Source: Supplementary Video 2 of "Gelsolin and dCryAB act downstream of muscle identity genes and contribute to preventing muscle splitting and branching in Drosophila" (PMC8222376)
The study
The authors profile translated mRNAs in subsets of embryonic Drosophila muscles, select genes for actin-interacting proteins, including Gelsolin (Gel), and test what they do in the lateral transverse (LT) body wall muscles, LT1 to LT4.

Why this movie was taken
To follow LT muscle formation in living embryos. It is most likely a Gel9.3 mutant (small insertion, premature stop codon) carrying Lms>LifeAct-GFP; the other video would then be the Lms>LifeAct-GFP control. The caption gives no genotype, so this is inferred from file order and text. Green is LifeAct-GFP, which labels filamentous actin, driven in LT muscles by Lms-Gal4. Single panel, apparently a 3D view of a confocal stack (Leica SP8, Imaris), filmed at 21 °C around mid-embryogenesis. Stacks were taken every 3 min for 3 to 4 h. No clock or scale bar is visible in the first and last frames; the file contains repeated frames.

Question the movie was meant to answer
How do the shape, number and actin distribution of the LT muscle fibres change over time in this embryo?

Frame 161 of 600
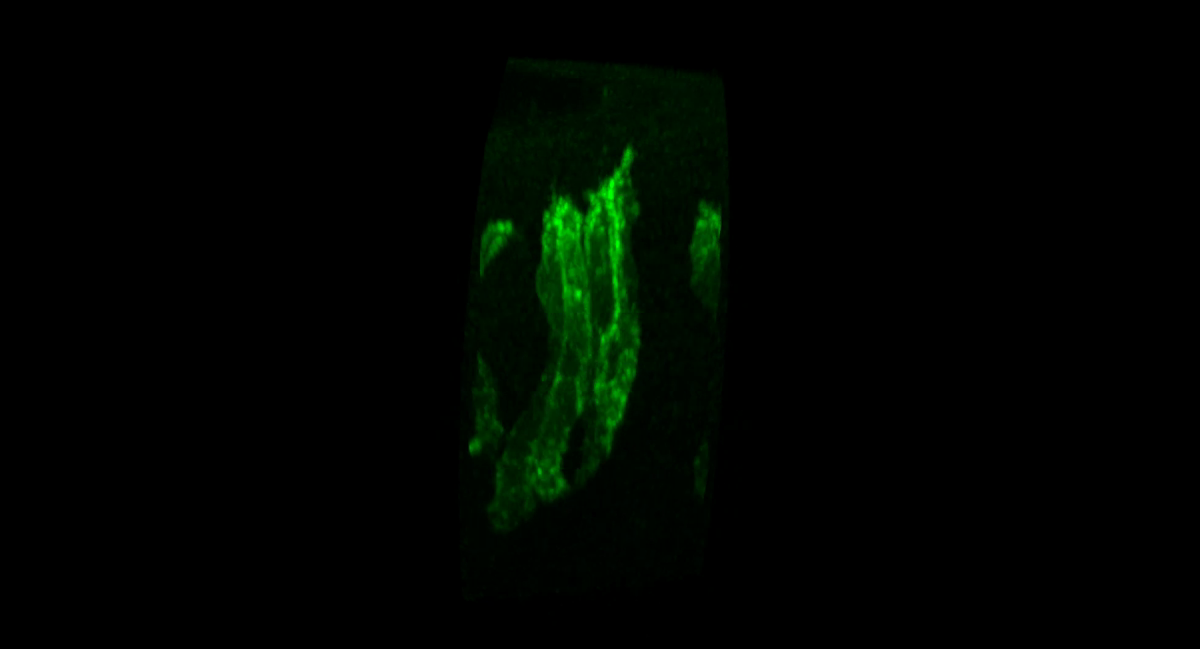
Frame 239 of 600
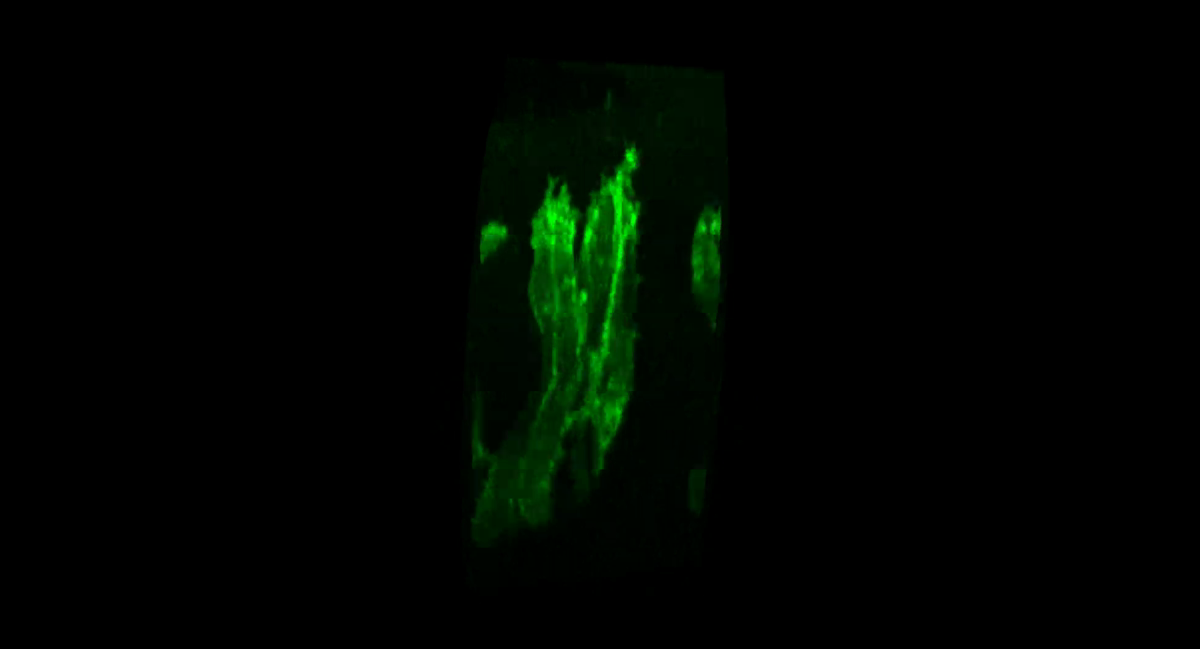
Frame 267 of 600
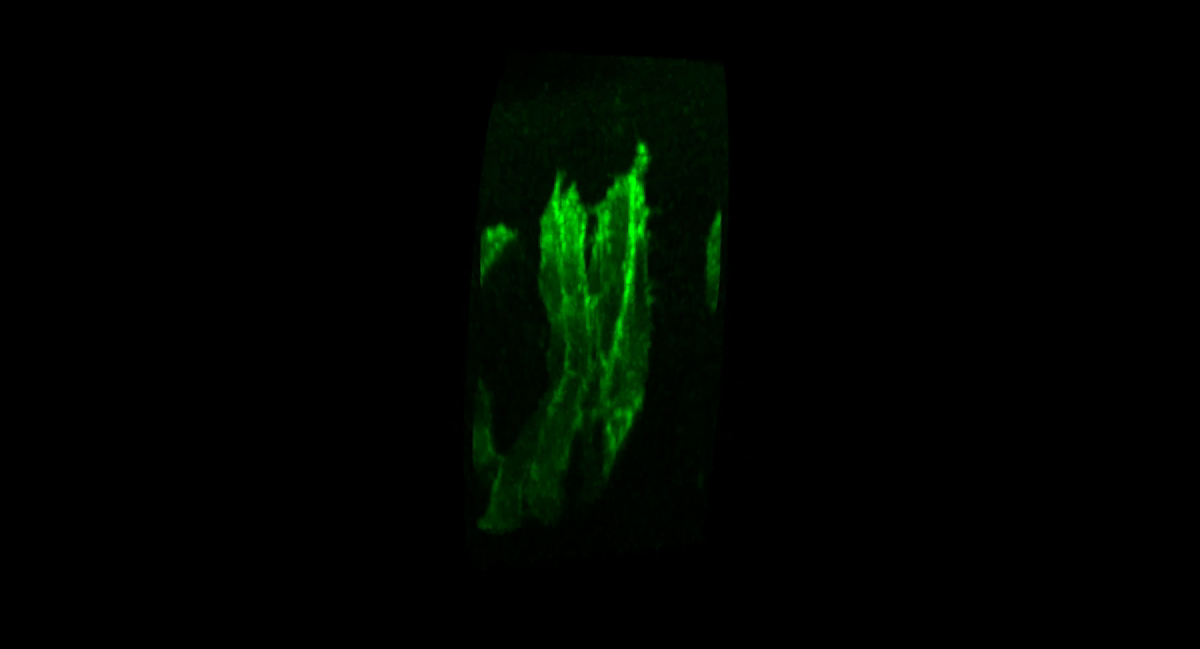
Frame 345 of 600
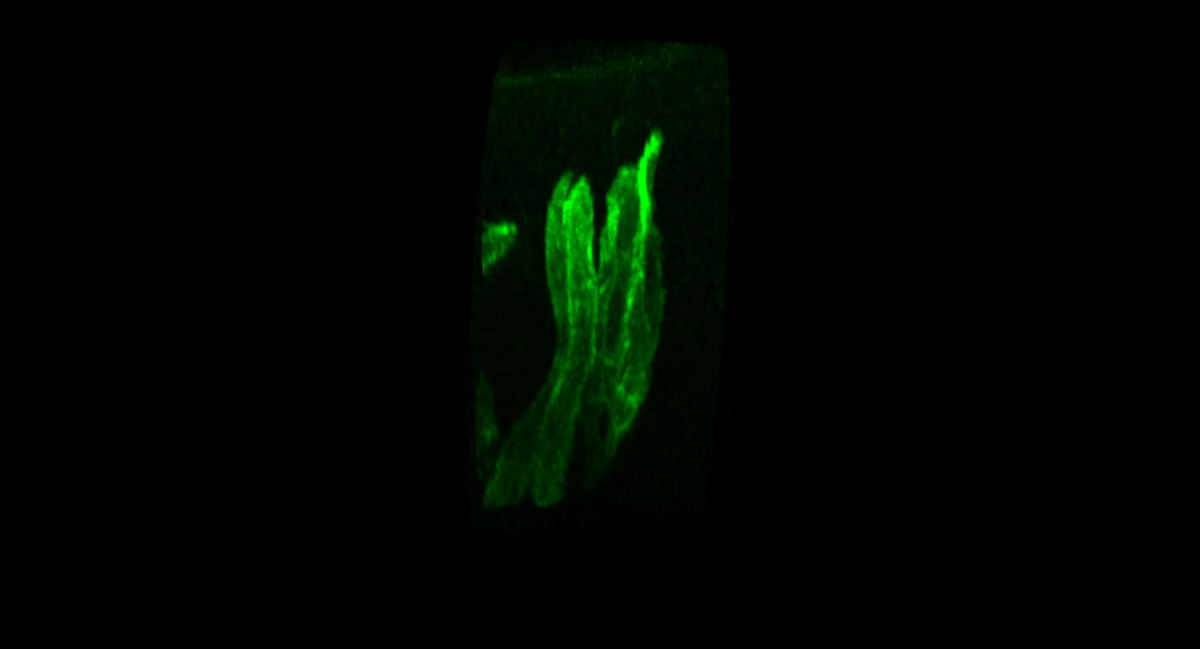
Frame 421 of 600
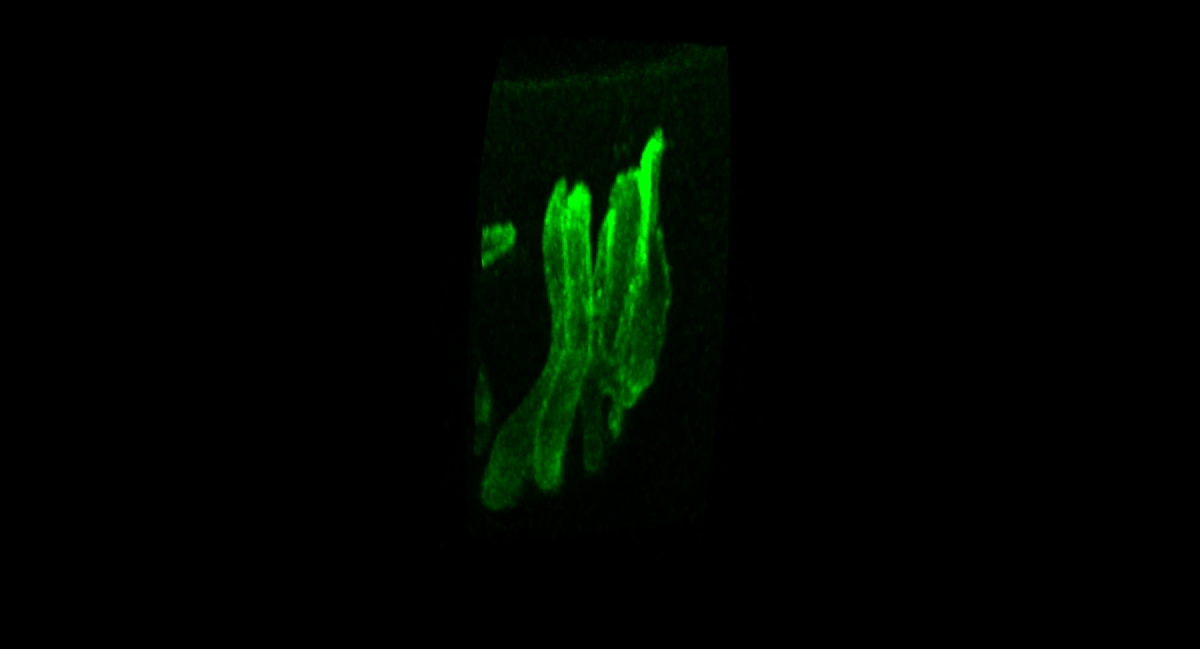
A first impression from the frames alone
The candidate extra fibre seems to have a stationary dorsal tip long before it gets its cap, which argues against a late split. Seen: an actin-rich streak lies along the inner edge of the right group from about frame 153. It is distinct by frames 237-305, becomes a knob by 440-474 and a solid cap by 539. Its upper end stays at roughly the same level relative to the neighbouring tips throughout, and no cleft is seen travelling along a fibre to release it. Inference: a separate myotube or branch was probably present early, hidden in projection, and was revealed as its neighbours pulled aside and it accumulated F-actin. If it is extra, this points to an early origin (additional founder, early branching or misallocation) rather than tearing of a formed fibre. The study's interest in Gelsolin makes the timing of any extra fibre important. Genotype and fibre count are not established.

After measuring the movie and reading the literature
Extra muscle's upper tip is set early
In one fly embryo lacking Gelsolin, the upper end of an extra muscle fibre can be followed as a nearly fixed actin-rich point about 40 to 55 minutes before it becomes a bright cap, but a gap at its lower end has already opened by then, as the authors reported.

The decisive tests cannot be run here. Without membranes, nuclei or optical sections, one segment in one embryo cannot show whether two fibres shared cytoplasm. What can be asked is when the fifth fibre's upper end appears and whether it moves.

Each abdominal segment normally has four lateral transverse muscles. Here a short fifth stands late in the movie between the left pair and the broad fibre; the one control movie has no equivalent. The first reader proposed that its upper end was in place long before its bright cap, arguing against a late split.

Averaging repeated frames leaves 69 images. Low on the inner edge of the right group, actin becomes about 2.5-fold brighter than the interior from frame 181, but not at the shoulder. LT2's edge and the control LT3 edge lack this step. Its upper limit, however, depends on the settings until frame 287, when 18 versions of the measure agree. So frame 153 is not supported; a tip is firm from 96 min, 42-54 min before the cap saturates.

From then on the tip stays 24-27 px below LT2's tip, while the broad fibre's shoulder moves from 36 to 49 px above it. It is therefore stationary relative to one neighbour, not to all. Neighbouring tips shift in the control too, in the opposite direction, so such shifts alone do not diagnose splitting. No cleft is seen running down from the dorsal side.

Ventrally the first reader overlooked a cleft. A second dark valley beside a faint prong strengthens between 60 and 72 min (pictures), though a weaker valley at 36 min blurs its onset. The authors mark this separation at 60 min in Figure 4E and arrow the same dorsal end from 120 min. They describe progressive subdivision of LT3 initiated at stage 15. The movie thus argues against tearing after frame 421, which they did not claim, and is compatible with what they did claim.

An extra founder is disfavoured by normal Kr progenitor counts, although Kr is described for LT2 and LT4 founders, so LT3 may not be fully covered. A folded edge that individualises later remains possible.

What remains new is small: the dorsal end is measurable before its first published arrow and keeps station with LT2 as its sister diverges. Others report supernumerary LTs in other genotypes and normal spacing and rounding of tips at this stage. Membrane and nuclear markers from stage 14 would decide the origin.

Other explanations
Cell origin and appearance overlap, so these do not sum to one.

1. Progressive split of an enlarged LT3 from about 60 min, as published. For: ventral cleft timing; excess myonuclei (Fig. 6). Against: no dorsal unzipping seen. About 55%.

2. Separate myotube from the start (extra founder or misallocated fusion), hidden in projection. For: stable tip, and a faint ventral prong already present by about frame 111 (by eye). Against: unchanged Kr progenitor count (Fig. 5D). Kr is described for LT2 and LT4 founders, so that count may be incomplete for LT3. About 15%.

3. The early streak is the folded cortical edge of the broad fibre and the dorsal end individualises there later. For: no membrane marker, and the tip is settings-dependent before frame 287. Against: ordinary edges lack the step. About 30%.

4. Drift, tilt or display artefact. Repeats were averaged and ratios do not depend on scaling; saturation affects only the cap. Tilt could explain part of the shoulder offset, since LT4 also shifts, but not a fifth tip. Under 10% for the tip.

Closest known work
PMC8222376 (source, opened) is nearest: same embryo, same fibre, same early ventral separation and dorsal actin build-up. Left as new: only that the dorsal tip is measurable from 96 min (first arrowed at 120 min), and keeps its offset from LT2 while the broad fibre moves away.
PMC13171102 (opened, passages): supernumerary or split LTs after dRyR loss or gain and Cam knockdown, same reporter; the passages I read show final muscle patterns, no tip timing.
PMC6127725 (opened, passages): normal LT tips are closely apposed with filopodia at stage 15, then space out, round up and gain actin bundles. Same exposure by spacing and actin build-up, but no extra fibre.
PMC3002276 (opened, passages): lms in LT1-4 founders, Kr in LT2 and LT4 founders; bears only on the founder-count caveat.
PMC7431191: search result only, not opened.

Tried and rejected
The first edge finder crashed, then gave unreliable gap and tip values where the left and right groups touch. A steepest-gradient tip estimate jumped between shoulder and tip. A single-threshold measure put a tip at t20-25 in 6 of 6 images; the 18-setting check showed that this was partly a result of its search window, so the firm onset was moved from frame 181 to frame 287 and the lead over the cap cut from 75-90 to 42-54 min. A first automatic ventral cleft count was not specific; a valley measure replaced it, with an early 0.55 valley at t12 unexplained. Which ventral prong belongs to the short fibre was not resolved. That this is an unreported fibre was rejected by Fig. 4E.

